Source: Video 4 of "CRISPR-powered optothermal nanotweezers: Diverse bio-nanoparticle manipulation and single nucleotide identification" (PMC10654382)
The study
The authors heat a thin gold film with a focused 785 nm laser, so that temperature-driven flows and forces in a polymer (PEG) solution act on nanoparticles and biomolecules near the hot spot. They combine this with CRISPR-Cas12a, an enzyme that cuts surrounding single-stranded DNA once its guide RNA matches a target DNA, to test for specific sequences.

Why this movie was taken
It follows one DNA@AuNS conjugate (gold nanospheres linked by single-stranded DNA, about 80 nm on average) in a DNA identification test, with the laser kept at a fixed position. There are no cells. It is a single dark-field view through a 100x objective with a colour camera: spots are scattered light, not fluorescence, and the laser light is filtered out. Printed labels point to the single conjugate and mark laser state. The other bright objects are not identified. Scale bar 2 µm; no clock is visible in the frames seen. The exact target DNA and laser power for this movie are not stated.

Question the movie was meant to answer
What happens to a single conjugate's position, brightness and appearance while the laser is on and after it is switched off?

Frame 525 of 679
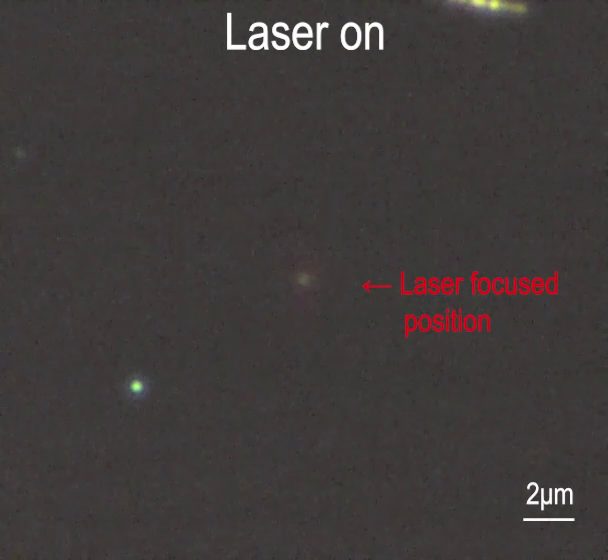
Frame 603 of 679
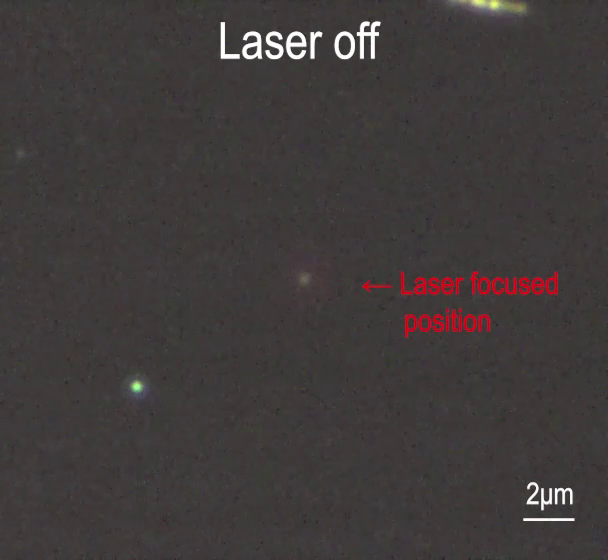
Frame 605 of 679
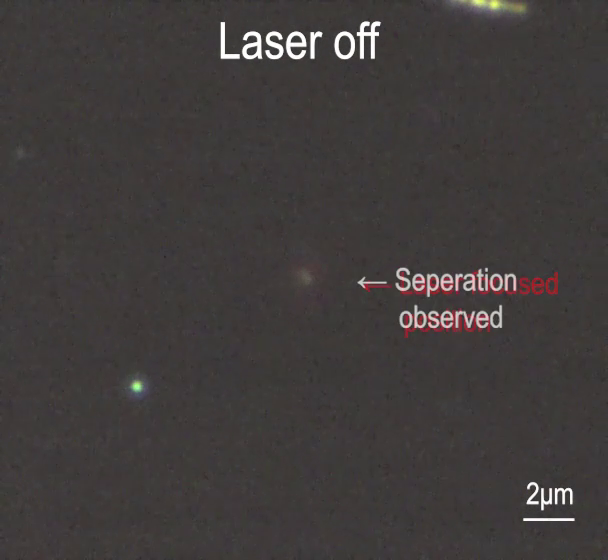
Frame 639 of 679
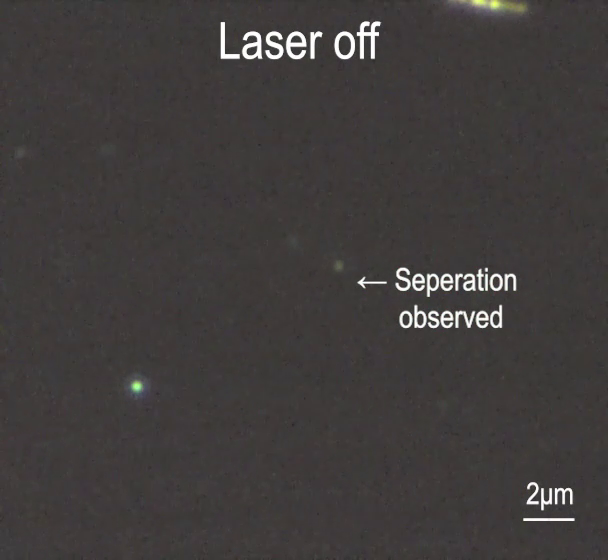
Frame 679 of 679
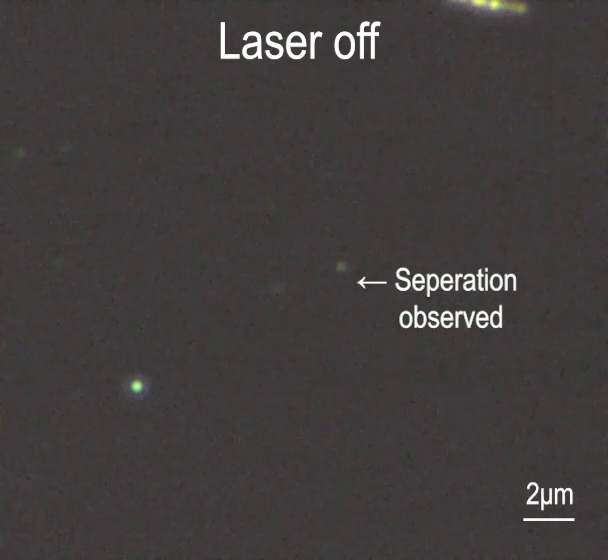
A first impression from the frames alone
The trapped spot resolves into two unequal scatterers, yet the brighter one looks undiminished. Seen: the glow is gone by 611, the spot elongates by 613, and two spots about 0.8 to 1 µm apart exist by 615 to 617. They then move independently. The fainter one scatters relatively more short-wavelength light and takes larger steps. The brighter one resembles the original conjugate in light, hue and mobility. Known: scattering of small gold spheres rises very steeply with size, so a tiny freed piece could leave the parent almost unchanged. Inference: the products are not what a conjugate falling fully apart should give. Either a minor piece was shed, or an intact conjugate parted from a second particle that had been trapped with it. The movie's separation label does not choose between these.

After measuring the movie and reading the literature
A claimed DNA-cutting event may be two particles
When the laser goes off in this one event, a trapped spot becomes two and the brighter one is as bright as the original particle, while the trap had suddenly gained light about 260 frames earlier, so a second captured particle fits somewhat better than a cut piece, although no arrival was seen.

First, what is missing. The claim that two particles shared the trap needs a visible arrival, a no-target control and a scattering model. The arrival was looked for and not seen; no control movie exists; no model was run.

The movie is offered as a DNA-cutting test: a gold conjugate is held at a warm spot, and if Cas12a cuts the DNA holding it together, two spots should drift apart when the laser stops. In this one event two spots do appear. The glow has gone by frame 611, the spot is stretched at 613 and resolved by 615, about 0.9 um apart.

The brighter spot has 1.04 times the light of the original conjugate at frames 167-197, with the same hue and similar steps. A stuck reference is equally bright in both periods, so a focus shift of the microscope is not the reason. The fainter spot has 44% of the bright one's light and is bluer, so it is no crumb. In 2 of 2 single-conjugate movies the brighter product is not dimmer than the original.

Earlier, with the laser steadily on, trapped light jumps at 351-353 while the reference does not. In a wide aperture the gain, 3525 +/- 214, is near the later faint spot, 3993 +/- 204, with green and blue within 5%. In tighter apertures the gain is clearly smaller than the faint spot, its red is 71%, and by 555-609 it has shrunk to 3130. A loosely held or defocused companion would spread its light this way, but that is untested.

What is seen, then: light was added to the trap, and the original's light is still there after separation. What is inferred: cutting should do the reverse, because joined gold much smaller than the wavelength scatters more than its parts. On that ground I favour capture of a second particle (about 65%) over cleavage (about 25%). The authors say neighbours are drawn in and must be guarded against. Their own reading, that cutting brightens the spot, survives if a coupled cluster scatters outside the visible band.

Video 3 agrees only in part: light nearly doubles before release, but as a ramp, with some saturation, and I did not match the gain to the faint piece.

The first reader's observation holds. Of the two readings offered, a minor shed piece is disfavoured and a co-trapped particle favoured. This concerns one event, with partial support from a second; it does not bear on the reported concentration dependence, measured over many captures.

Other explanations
A. Cas12a cleavage at ~351, pieces held together until release (authors' general account): ~25%. For: abrupt step, no visible arrival, step smaller than the faint spot in tight apertures, conjugates of tens of spheres that may be cut into two or more pieces. Against: the would-be parent is undiminished, and pieces should give less light than the joined whole. Survives if coupling moves light out of the visible band, or if the original sat at another height; the reference is stuck and cannot report that.
B. A tiny piece was shed (first reader's other option): ~4%. Against: the faint spot has 44% of the bright one's light.
C. A particle drifted in only after laser-off: ~3%. Against: elongation at 613 starts from the trap centre; the earlier step would be unrelated.
D. Focus, glow or splice made the step: ~3%. Against: reference and upper-left particles flat across 351; no repeats or jumps outside the title card. A change of laser glow is not excluded for the red part.

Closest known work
Nearest: PMC10654382 (source, opened in passages): same event class, brightening and two spots read as cleavage, entry of extra particles named as a risk. Left as new: the bright product equals the original, and Video 4 has an abrupt step at 351-353.
PMC9464242 (opened in passages): gold particles join a laser trap one after another under dark field; differs in 400 nm size, optical binding, resolved particles, no DNA.
PMC9373821 (opened in passages): Cas12a alone only partly dismantles DNA-linked gold clusters (67% Raman loss), which keeps partial cutting plausible; bulk Raman, no trap.
PMC11308380 and PMC10725443: search openings only, not opened.

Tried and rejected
Visible arrival before 351: not found; block-like transients also occur at other times. Splices and repeats: only the title card. Pre-laser brightness as baseline: rejected, the reference brightened by half around frames 120-150. Step equal to faint spot: holds at r=12 only, fails at r=7 and r=9. Bright faster than original: no difference beyond error. Approaching blob in Video 3, frames 196-235: none clear. Other free faint particles in the field: 6 weak detections (5.4-7.2 sigma) at 637-679, not linked into a track by the linker, so weak evidence of a supply of newcomers. Correction to my first version: the filter sees the faint spot in 10 of 11 sampled frames, not 8. Not run: glow modelling, defocus modelling, scattering simulation, no-target control (no movie).

